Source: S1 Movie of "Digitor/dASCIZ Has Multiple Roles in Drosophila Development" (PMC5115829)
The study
The authors study Digitor, the fly counterpart of human ASCIZ. They test which proteins it binds, where it sits in cells, and what happens in flies that lack it. One binding candidate is Skeletor, a protein of the spindle matrix, so they also look at Digitor in dividing nuclei.

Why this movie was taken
To follow Digitor live during mitosis together with microtubules. A living, manually dechorionated syncytial Drosophila embryo expresses two transgenes: full-length Digitor tagged with 3xHA and mCitrine (green) and tubulin tagged with mCherry (red, microtubules). No mutation or drug treatment is described. Leica TCS SP5 confocal, 63x 1.4 NA objective; whether this movie shows a single plane or a projection is not stated. Three panels: left, merge; middle, green channel; right, red channel. A clock (h:min:s.ms) is printed at the top right of each panel and runs from 0 to 20 min; 207 frames, about 6 s apart if evenly spaced. No scale bar is given.

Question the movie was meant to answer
Where is Digitor relative to the microtubules over time as the nuclei go through division cycles?

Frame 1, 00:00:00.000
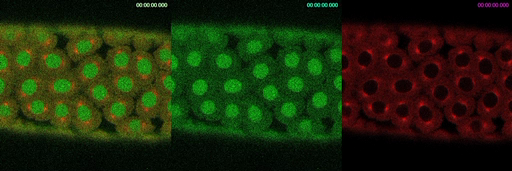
The embryo is a syncytium: its nuclei share one cytoplasm and divide almost synchronously near the cortex, in rapid cycles without cytokinesis. Each nucleus sits in its own island of cytoplasm organised by a pair of centrosomes. In other work on fly embryos, these cycles alternate S phase and mitosis with little or no gap phase, and the nuclear envelope opens only partly, mainly at the spindle poles, so large proteins can mix between nucleus and cytoplasm before reimport in the daughters. The experiment asks where Digitor, a zinc-finger protein and candidate partner of the spindle-matrix protein Skeletor, goes during this sequence: onto the spindle, onto chromosomes, or into the cytoplasm.

The nuclei are now in late interphase or early prophase. Their envelopes are still closed to tubulin, which is excluded from every nucleus, while Digitor is concentrated inside, with a weaker cytoplasmic pool. Many nuclei already carry two tubulin-rich asters on roughly opposite sides, so their centrosomes have duplicated and separated and the future spindle axis is set, but no spindle has formed. Digitor shows no clear enrichment at the asters. The wide spacing of the nuclei suggests an early blastoderm cycle, probably 10 or 11, and the dark gaps are probably spaces between the cytoplasmic buds that bulge from the surface.

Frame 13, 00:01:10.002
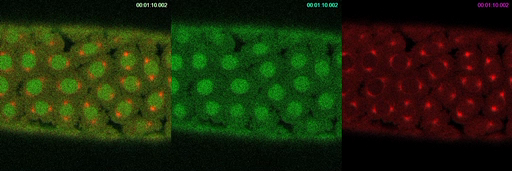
The nuclei enter mitosis as their envelopes lose the ability to keep nuclear and cytoplasmic proteins apart. Tubulin stays excluded until about 45 s. By 55 s it has entered the nuclei toward one end of the field while those toward the other end are still dark, and by 1:10 nearly all have filled. The event thus sweeps across the syncytium in under half a minute, consistent with the Cdk1-driven mitotic waves known from other work.

Digitor leaves over the same seconds: its nuclear signal drops as the cytoplasm brightens, which argues for leakage rather than bleaching. Import has probably failed along with the permeability barrier. Some Digitor still fills the nuclear region diffusely, either because escape is incomplete or because something there retains it.

The centrosomes meanwhile mature into compact, brighter asters on opposite sides of each nucleus, probably by nucleating more microtubules. Digitor does not visibly gather on them, and no bipolar spindle is resolved yet.

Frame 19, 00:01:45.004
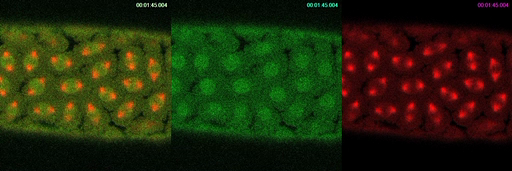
The nuclei move into prometaphase and build spindles, with the lagging ones catching up. Microtubules from each centrosome now reach into the former nuclear space, and the compact asters of 1:10 have become broad, inward-pointing half-spindles, nearly meeting in some nuclei by 1:45. Tubulin admitted through the failing envelope probably supports this growth, and chromosome-derived Ran-GTP may promote it. By 1:20 tubulin inside even the last nuclei already exceeds the cytoplasmic level, and it keeps rising. The bright masses draw closer together, which could be growth inward, modest pole approach, or both.

Digitor keeps dropping, from nearly twice the cytoplasmic level to about one and a half times, but still fills a diffuse, rounded domain between the poles. It forms no fibres and does not concentrate at the poles as tubulin does. Such a residue fits slow escape through a partly intact envelope or weak retention by chromatin or matrix; so far the movie cannot separate them.

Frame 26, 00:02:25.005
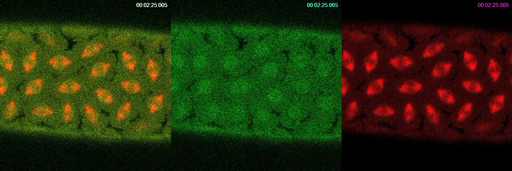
The nuclei finish building bipolar spindles and approach or reach metaphase. Microtubules growing from the two poles fill the gap between them: by about 2:05 most paired half-spindles have merged into tapered spindles, and from 2:10 separate bundles span the equator. These are probably kinetochore fibres plus overlapping antiparallel microtubules, cross-linked and sorted by motors. After that, spindle shape and length hardly change, as expected when opposing forces balance while chromosomes align. Overall pole-to-pole length stays similar during the filling, so the earlier narrowing of the gap was mainly inward microtubule growth.

Digitor continues to equalise with the cytoplasm, leaving rounded domains around the spindles that are only about 30% above it by 2:25. It does not follow the tubulin into the poles as they brighten, which argues against strong microtubule binding. Averaged over many spindles, the residue is not uniform: it lies in the two spindle halves and dips at the equator by 6-8% of the cytoplasmic level. Tubulin dips there too, so the dip probably marks aligned, unlabelled chromosomes taking up space. Digitor therefore seems to be kept out of the chromosome plate, which favours a pool held loosely in the spindle space over one bound to chromatin.

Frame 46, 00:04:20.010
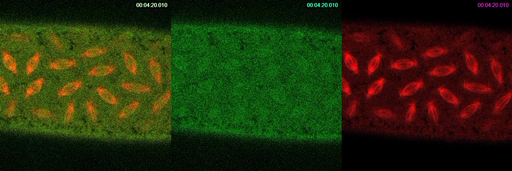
The spindles hold metaphase for well over a minute and then enter anaphase. Until about 3:20 they keep a nearly constant length, as expected while opposing motors balance and chromosomes remain attached to both poles. From about 3:40 they creep longer, faster after 4:05, and by 4:20 the leaders, toward one end of the embryo, have grown by about a quarter and the laggards by about a tenth. Their interiors thin out, leaving long bundles that bow along the sides from pole to pole. This suggests that APC/C has triggered sister separation: kinetochore fibres probably shorten while kinesin-5 slides overlapping interpolar microtubules apart.

Digitor's residue shrinks to about 15% above cytoplasm by 4:00 and stays out of the equator through metaphase. In the leaders this equatorial gap closes between about 4:05 and 4:20, just as elongation speeds up, and the former equator becomes slightly richer than the spindle halves. The simplest reading is that the chromatids have left the plate and Digitor fills the space between them. It never marks the interpolar bundles or poles, and no paired signals move apart where separating chromatids would lie. This argues against Digitor binding chromosomes, although very weak binding could be lost in noise.

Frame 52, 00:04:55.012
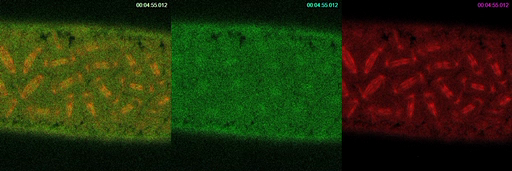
The spindles drive anaphase B, and the leaders reorganise into late-anaphase or early-telophase midzones. Laggards at the opposite end still elongate as continuous spindles, reaching the long, bundled shape the leaders had at 4:20, so mitotic exit travels the same way as entry. In the leaders, from about 4:40, tubulin thins just inside each pole, and by 4:55 many spindles consist of a central bundle flanked by two separate small asters. The gaps probably mark where chromatids have arrived and their kinetochore fibres have disassembled. The persisting bundle is probably overlapping interpolar microtubules, cross-linked by Feo/PRC1 and kinesins; in a syncytium it helps hold sisters apart without a cleavage furrow. Spindle tubulin also dims, consistent with net disassembly as Cdk1 activity falls.

Digitor's residue gathers over the spindle middle, reaching about 20% above cytoplasm in leaders and laggards alike, while it falls in the outer spindle. At the leaders' probable chromatid sites it sits at or slightly below the cytoplasmic level. The pool is therefore left between the separating daughters, not carried with them. Tubulin is still denser toward the poles when the central peak first forms, so microtubule density alone does not explain it. No reimport is detectable.

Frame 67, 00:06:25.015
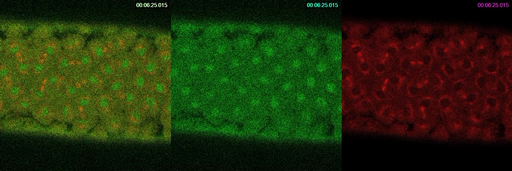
The embryo completes nuclear division: spindles give way to paired daughter nuclei that re-enter interphase, leaders first. By 5:15 the laggards too have lost their pole-side fibres, leaving short midzone bundles, many of them split in the middle by 5:25, probably where antiparallel overlaps are densely cross-linked. These remnants shrink and fade, persisting longest among the laggards. Polar asters spread into cups around tubulin-poor zones, which become round nuclei by 6:10-6:25. Chromatin probably excludes tubulin first, then the resealing envelope does.

Digitor's last patches stay over the midzones between the daughters, fading in the leaders by about 5:35 and in the laggards over the following 10-20 s. At about 5:05-5:20 the daughter sites themselves hold about 3% less Digitor than the cytoplasm, as expected if condensed chromatin excludes it. Digitor then appears in the leaders' daughters around 5:45, in laggards around 6:00, and in nearly all by 6:25, matching the dark tubulin holes. Several laggard daughters show small holes by 5:30 but no Digitor for about 25-30 s. This order, from exclusion to filling, favours renewed importin-driven import over carriage on anaphase chromosomes; chromatin binding may help retain it afterwards. Digitor marks neither polar asters nor midzone fibres.

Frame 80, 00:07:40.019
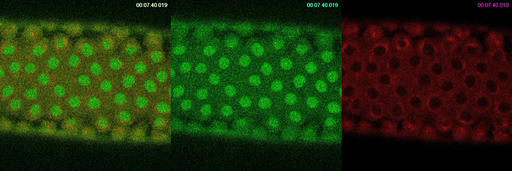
The daughter nuclei rebuild themselves as interphase compartments, importing Digitor and swelling. Between 6:25 and 7:40 they turn from small, faint patches into bright, rounded nuclei, widening by roughly 30%, and laggards largely catch up. Digitor's concentration climbs at a steady pace even as nuclear volume grows, while the surrounding cytoplasm dims. This means net import outpaces dilution, drawing down the shared pool. It supports importin-driven uptake through new pores, with chromatin binding possibly helping retention. Growth probably reflects import of nuclear proteins, envelope expansion and chromatin decondensation, as S phase would be starting in these cycles.

The last midzone remnants, still present among laggards at 6:45, are almost gone by 7:15. The bright tubulin cups relax into thin perinuclear networks, consistent with disassembly and redistribution of mitotic microtubules. Tubulin stays excluded from nuclei as Digitor fills them, so they occupy complementary compartments again. Along the embryo's margins, cytoplasmic buds become more distinct, probably as centrosome-organised actin caps re-expand.

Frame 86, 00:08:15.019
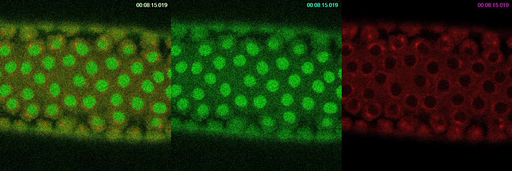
The nuclei are in interphase, probably S phase, and still loading Digitor. Its nuclear signal rises by nearly a tenth, at an undiminished pace, in the central field, and the nuclei round up and widen slightly, while the cytoplasm dims a little. A rise shared by leaders and former laggards fits import still outpacing export and dilution. A small focus change could add to the apparent gain.

Digitor fills the nuclei broadly, with no resolved foci or rim; the fine mottling changes from frame to frame and is probably noise. Chromatin binding may help retain it, but this distribution cannot show that.

Tubulin stays excluded from the nuclei, outlining them as thin perinuclear networks. Brighter spots sit beside several nuclei near the margins, probably interphase centrosomes. I see no consistent separation into opposite asters and no spindle assembly, so preparation for the next mitosis is not yet visible. Digitor does not accumulate at these spots.

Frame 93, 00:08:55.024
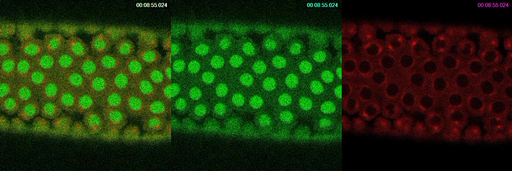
The nuclei stay in interphase, most likely S phase, and keep importing Digitor while they grow. In the central field, almost every nucleus widens by a few percent and brightens modestly between 8:15 and 8:55, gradually and without a visible wave, while the cytoplasm stays level or dims slightly. Because concentration holds or rises in a larger volume, each nucleus probably contains more Digitor, as expected if importin-driven uptake still exceeds export. Growth probably reflects continued uptake of nuclear proteins and envelope expansion around replicating chromatin. Digitor remains spread throughout the nucleus, with no stable foci.

The envelopes still exclude tubulin sharply, so the permeability barrier is intact. Tubulin-rich spots, probably centrosomes, persist beside nuclei near the margins, a few of which show two. Central nuclei show mostly thin outlines, perhaps because the optical section passes below their apical centrosomes, so centrosome separation there cannot be judged. Digitor still does not mark the spots.

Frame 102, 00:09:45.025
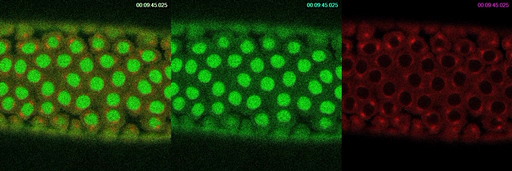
The nuclei pass through late interphase, and their centrosomes appear to be getting ready for the next division. Near the margins, several nuclei carry tubulin-rich spots on roughly opposite sides, which become clearer by 9:45. Some of these pairs were already present at 8:55, so the centrosomes had separated there by then. In the central field, tubulin patches beside the nuclei also strengthen slightly, perhaps from more microtubule nucleation, although a small focus shift toward the apical centrosomes would look similar.

Several nuclei change from round to slightly oval, and one near the margin is stretched between its two spots. Microtubules and dynein at the envelope could deform nuclei this way, but this is a guess.

Digitor still rises slightly as the nuclei widen a little, so import probably still exceeds export. It remains diffuse within them and absent from the spots. Tubulin stays sharply excluded: the envelope barrier is intact and mitotic entry has not visibly begun.

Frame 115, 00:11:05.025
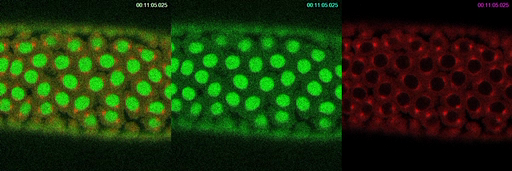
The nuclei complete late interphase and come close to prophase, with centrosomes now paired around many of them. In the central field, faint perinuclear tubulin resolves into discrete spots. By 11:05 many nuclei carry two, often on roughly opposite sides, so separation set up earlier near the margins is now evident centrally and the next spindle axes are being laid down. Most of this sharpening comes within about 15 s, at 9:50-10:05, together with shrinking marginal nuclei and new clefts between central nuclei. That fits the optical section shifting toward the apical centrosomes better than sudden maturation, so the pairs may have been present earlier. After 10:05 the spots change little.

Central nuclei widen slightly, and several stay oval, some elongated between their spots, which fits pulling or pushing by microtubules at the envelope. Digitor rises a further few percent and stays diffuse within them, without enrichment at centrosomes, so loading is slowing but probably not finished. Tubulin remains excluded, so the envelope barrier holds. The arrangement now resembles the movie's start, shortly before the first barrier loss.

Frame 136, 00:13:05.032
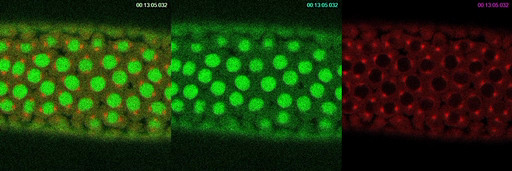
The nuclei stay poised in late interphase or prophase while their centrosomes prepare for division, and the first of them begin to lose their barrier at the end. Asters beside the central nuclei become more compact and somewhat brighter, and many nuclei are flanked by a roughly opposite pair. This fits continued maturation, probably Polo- and Aurora A-driven recruitment of γ-tubulin, although a changing section depth may add to it: several marginal nuclei and one more central nucleus shrink and dim while their neighbours do not, with no wave.

Most central nuclei keep Digitor high and diffuse, with little further gain, so import and dilution are probably near balance. Digitor still avoids the asters. Tubulin remains excluded from most nuclei, but from about 12:55 to 13:05 it starts leaking into a few toward one end, the end that led the first mitosis, and Digitor begins to dip there.

About 12 minutes have passed since the first barrier loss. In other work, cycles lengthen as nuclei titrate replication factors and Chk1 delays Cdk1 activation; that probably explains this long interphase, though temperature also matters.

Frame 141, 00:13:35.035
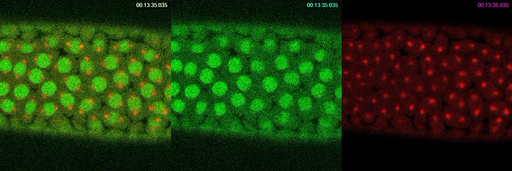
The nuclei enter a second mitosis as their envelopes stop excluding tubulin. By 13:10 a few nuclei are filling; by 13:15 most toward one end have filled or are filling while those toward the other stay dark, and by 13:30 nearly all have lost exclusion, consistent with a Cdk1-driven wave. The same end leads as before. The barrier losses are about 12.4 min apart at both ends of the field, plausible for a cycle 11 or 12 given unknown temperature.

Tubulin fills a nucleus within roughly 10-20 s, but Digitor drains more slowly: at 13:35 it is still about twice the brightening cytoplasm even in the leaders, which have dimmed most. Weak nuclear retention or slow escape of a larger complex could explain this, though tubulin binding inside might hasten its entry.

The asters sharpen and brighten, probably through stronger nucleation, without gathering Digitor. No bipolar spindles are resolved yet.

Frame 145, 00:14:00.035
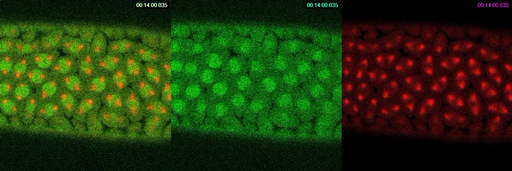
The nuclei progress into prometaphase and start building the second set of spindles. Asters that were compact at 13:35 brighten and broaden into inward-pointing half-spindles; in the leaders these nearly meet by 14:00, while laggards still have separate asters. As in the first mitosis, this takes about 45-55 s from barrier loss, so the lengthened interphase has not visibly slowed spindle assembly. The bright masses of many pairs draw roughly 10-20% closer. Because inward growth was mainly responsible last time, it probably is again, with centrosomal nucleation and chromatin-derived Ran-GTP likely contributing, though slight pole approach is possible.

Digitor falls steadily in nearly every nucleus while the cytoplasm stays raised. At 14:00 it is still roughly 1.6 times the cytoplasmic level in the leaders and 1.7 times in the laggards. The remainder is a rounded, diffuse domain between the poles, without fibres or polar enrichment. Its repeated slow loss makes a chance focus effect unlikely, but cannot separate restricted escape from weak chromatin or matrix retention.

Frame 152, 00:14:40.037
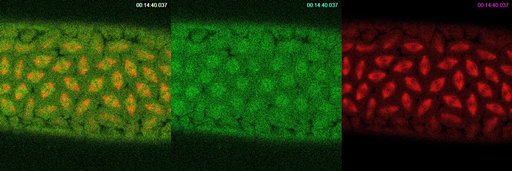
The nuclei turn paired half-spindles into complete bipolar spindles and approach metaphase. Microtubules from opposite poles bridge the gap in the leaders by about 14:10–14:20. Laggards follow, and nearly all central spindles are continuous and tapered by 14:40. Separate bundles emerge from about 14:20 and sharpen after 14:35, probably as kinetochore fibres form and motors and cross-linkers gather overlapping microtubules. Pole-to-pole length changes little, so the gap closes mainly by inward growth. Resolved bundles appear roughly 65–75 s after barrier loss, much as in the first mitosis, so the long interphase has not visibly slowed assembly. Chromosome alignment is inferred.

Digitor continues to equalise with the cytoplasm, leaving faint, rounded domains that stay strongest among the laggards. These lie between the poles without tapering toward them or resolving into bundles, even as the spindle's tubulin increases. This repeats the first mitosis and argues against strong microtubule binding, but a loosely enclosed pool, weak matrix binding and weak chromatin binding all remain possible.

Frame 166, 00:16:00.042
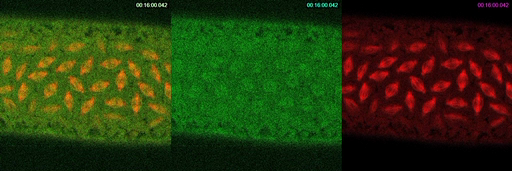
The spindles hold metaphase, with opposing forces roughly balanced. Nearly all keep their tapered shape and pole-to-pole length from 14:40 to 16:00, and none shows the sustained elongation or hollow middle that marked anaphase last time. Sister chromatids are therefore probably still attached to both poles until the checkpoint is satisfied and APC/C acts. At about 2 min 45 s after barrier loss, this is close to when the first spindles began lengthening, so a delay is not evident. A few spindles pivot by roughly 20-30° without lengthening, perhaps through astral microtubules and dynein at the cortex, or cytoplasmic flow.

Digitor's residue fades slowly to about 12-17% above cytoplasm by 16:00, while spindle tubulin stays strong. As in the first metaphase, it becomes poorer at the spindle equator than in the two halves, by about 4% of the cytoplasmic level from about 15:00 on, again where aligned chromosomes should be. This repeats the mismatch with microtubules and favours a soluble pool in the spindle space over chromatin binding; slow escape and weak matrix association both remain possible.

Clefts between the marginal buds become less distinct as the embryo outline widens, so furrow retraction cannot be told from a deeper optical section.

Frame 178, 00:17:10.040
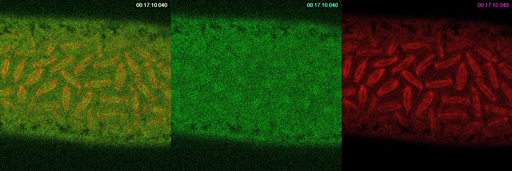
The spindles leave metaphase and enter anaphase. They keep nearly constant length until about 16:25. From about 16:35 their interiors thin, and after 16:45 they lengthen faster, by roughly 30-40% in many by 17:10. Spindles toward one end lead, while those at the other are still shorter and brighter, so anaphase also crosses the syncytium as a wave.

Tapered spindles become blunt, parallel-sided bundles as their tubulin dims. APC/C has probably released sister chromatids: kinetochore fibres shorten toward the poles while kinesin-5 slides interpolar microtubules apart. The dimming is too quick for bleaching and probably reflects net disassembly as Cdk1 activity falls. Chromatids remain unlabelled.

Spindles reach a fifth above their metaphase length about 3 min 35-40 s after barrier loss, against nearly 3 min 30 s in the first mitosis, so the pace from barrier loss to anaphase has hardly changed.

Digitor's residue moves as it did before. Its equatorial gap closes at about 16:40, as elongation starts, and the outer spindle falls nearly to the cytoplasmic level, leaving a central remnant roughly 10-15% above it between the probable chromatid sites. It marks neither bundles nor those sites.

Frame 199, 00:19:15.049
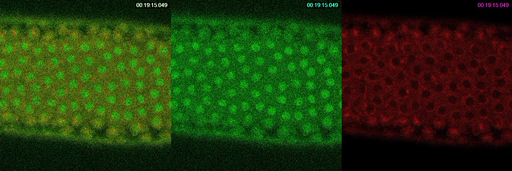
The embryo completes its second nuclear division, and the daughter nuclei re-enter interphase and reload Digitor. By 17:30 the leaders have lost tubulin just inside the poles, leaving central bundles between small asters. By 17:50 these are short midzones, many split in the middle, that shrink and are almost gone by 19:15. Polar asters open into cups around tubulin-poor zones, which become sharp round holes as the envelopes reseal.

Digitor's remnant again gathers over the spindle middle, between the separating daughters, and vanishes by about 18:15. At about 17:30 the daughter sites hold roughly 4-5% less Digitor than the cytoplasm, so it is shut out of the chromatid masses, which argues against carriage on them. Some leader daughters already exclude tubulin at 18:15 but hold no visible Digitor; it appears in leaders around 18:20-18:30, in most by 18:50 and brightly throughout by 19:15. This repeated order favours renewed importin-driven import, with Digitor ignoring asters and midzone fibres.

Barrier loss to reappearance takes about 5 min 15 s, against 5 min before, so this mitosis is only slightly longer overall. Marginal buds become distinct again at the same phase, supporting cell-cycle-linked cortical remodelling, though focus may contribute.

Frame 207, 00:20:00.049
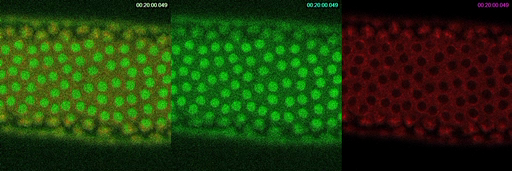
The daughter nuclei rebuild their interphase compartments, reloading Digitor and swelling, as they did after the first division. Nearly all central nuclei brighten steadily and widen by roughly 12% between 19:15 and 20:00, and laggards nearly match leaders. The cytoplasm dims, so import outpaces dilution and draws down the shared pool, probably through importins as S phase starts. Tubulin stays excluded while its perinuclear cups thin into faint networks, probably as mitotic microtubules disassemble and redistribute. Digitor remains diffuse, without stable foci.

The nuclei and marginal buds also drift together by about one nuclear diameter along the embryo; cortical flow or movement of the whole embryo could cause this.

Across two divisions, Digitor alternates between nuclear concentration in interphase and dispersal in mitosis, complementary to tubulin. Its transient residue fills the spindle space, avoids the equator at metaphase and gathers between the daughters in anaphase. It never visibly marks spindle fibres, poles or separating chromatids, so chromosome binding looks unlikely, while weak matrix association remains possible. Testing Skeletor binding would need a Skeletor or chromatin marker.

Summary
The syncytial nuclei go through two near-synchronous divisions in a shared cytoplasm, and Digitor alternates between nucleus and cytoplasm as the nuclear barrier opens and closes. In interphase (0:00), Digitor is concentrated in nuclei that exclude tubulin. At about 0:40–1:15 the barrier fails in a wave: tubulin enters and Digitor disperses. Centrosomal microtubules build spindles by about 2:25, which elongate from about 3:40, faster after 4:05, leaving midzones by 5:15. Daughter nuclei exclude tubulin again and Digitor returns at about 5:45–6:25, probably through importins.

The nuclei then grow and load Digitor through a long interphase, during which paired centrosomes become evident. The second barrier loss comes at about 13:00–13:35, with spindles by 14:40, anaphase from about 16:35 and Digitor's return from about 18:20. Mitosis takes nearly the same time in both rounds. By 20:00 the nuclei are about twice as numerous, and smaller than at the same phase of the previous interphase, as expected when division continues without cell growth. Cdk1 activity probably times the sequence, but was not imaged.

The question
The movie answers the question clearly for bulk location and partly for the spindle. Digitor and tubulin occupy complementary compartments in interphase (0:00, 9:45, 20:00). In mitosis Digitor becomes mostly cytoplasmic, but a diffuse residue remains between the poles (14:00). Averaged over many spindles, this residue avoids the metaphase equator, where chromosomes should be, then gathers over the spindle middle between the separating daughters (4:55, 17:30) and is gone before Digitor refills the nuclei. It never visibly marks asters, spindle fibres or separating chromatids, in either division, which argues against strong microtubule or chromosome binding. Weak binding below the noise cannot be excluded. The residue could be matrix association or slow escape from a partly enclosed spindle region. Without Skeletor or chromatin markers, the movie does not show whether Digitor joins the spindle matrix.

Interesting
1. Digitor's excess falls by half within about 15–30 s of tubulin entry, yet a residue 10–20% above cytoplasm lasts into telophase. Its equatorial gap closes as fast elongation begins, and the pool is left between the daughters. I am confident of this pattern, which repeats in both mitoses; that chromosomes cause the gap is inferred. In other work, dextrans up to 2000 kDa met no diffusion barrier after envelope breakdown (PMC6261614), although membranes surround the spindle (PMC9671068), so simple trapping needs testing. The matrix protein Chromator follows microtubules and centrosomes in that work, which Digitor does not. Imaging Digitor with histone and Skeletor markers, FRAP of the residue, and colchicine to remove microtubules would separate the models.

2. Daughter sites first hold slightly less Digitor than the cytoplasm, and some laggards show tubulin holes 25–30 s before Digitor appears. Condensed chromatin may exclude both proteins first, with import restarting as the envelope reseals. I am fairly confident of the order; the lag is shorter in many leaders and limited by noise. Imaging with an NLS reporter and a nucleoporin marker, and blocking import, would test this.

3. The same end of the field leads both mitoses, and mitotic exit follows the direction of entry. In other work, blastoderm divisions sweep in waves from the embryo's poles (PMC3616919), so the leading end may simply be nearer a pole; a Cdk1/Chk1 gradient, nuclear density or temperature could also bias timing. I am confident of the direction, but this is one embryo. Whole-embryo imaging with a Cdk1 sensor, with and without Chk1, would test it.

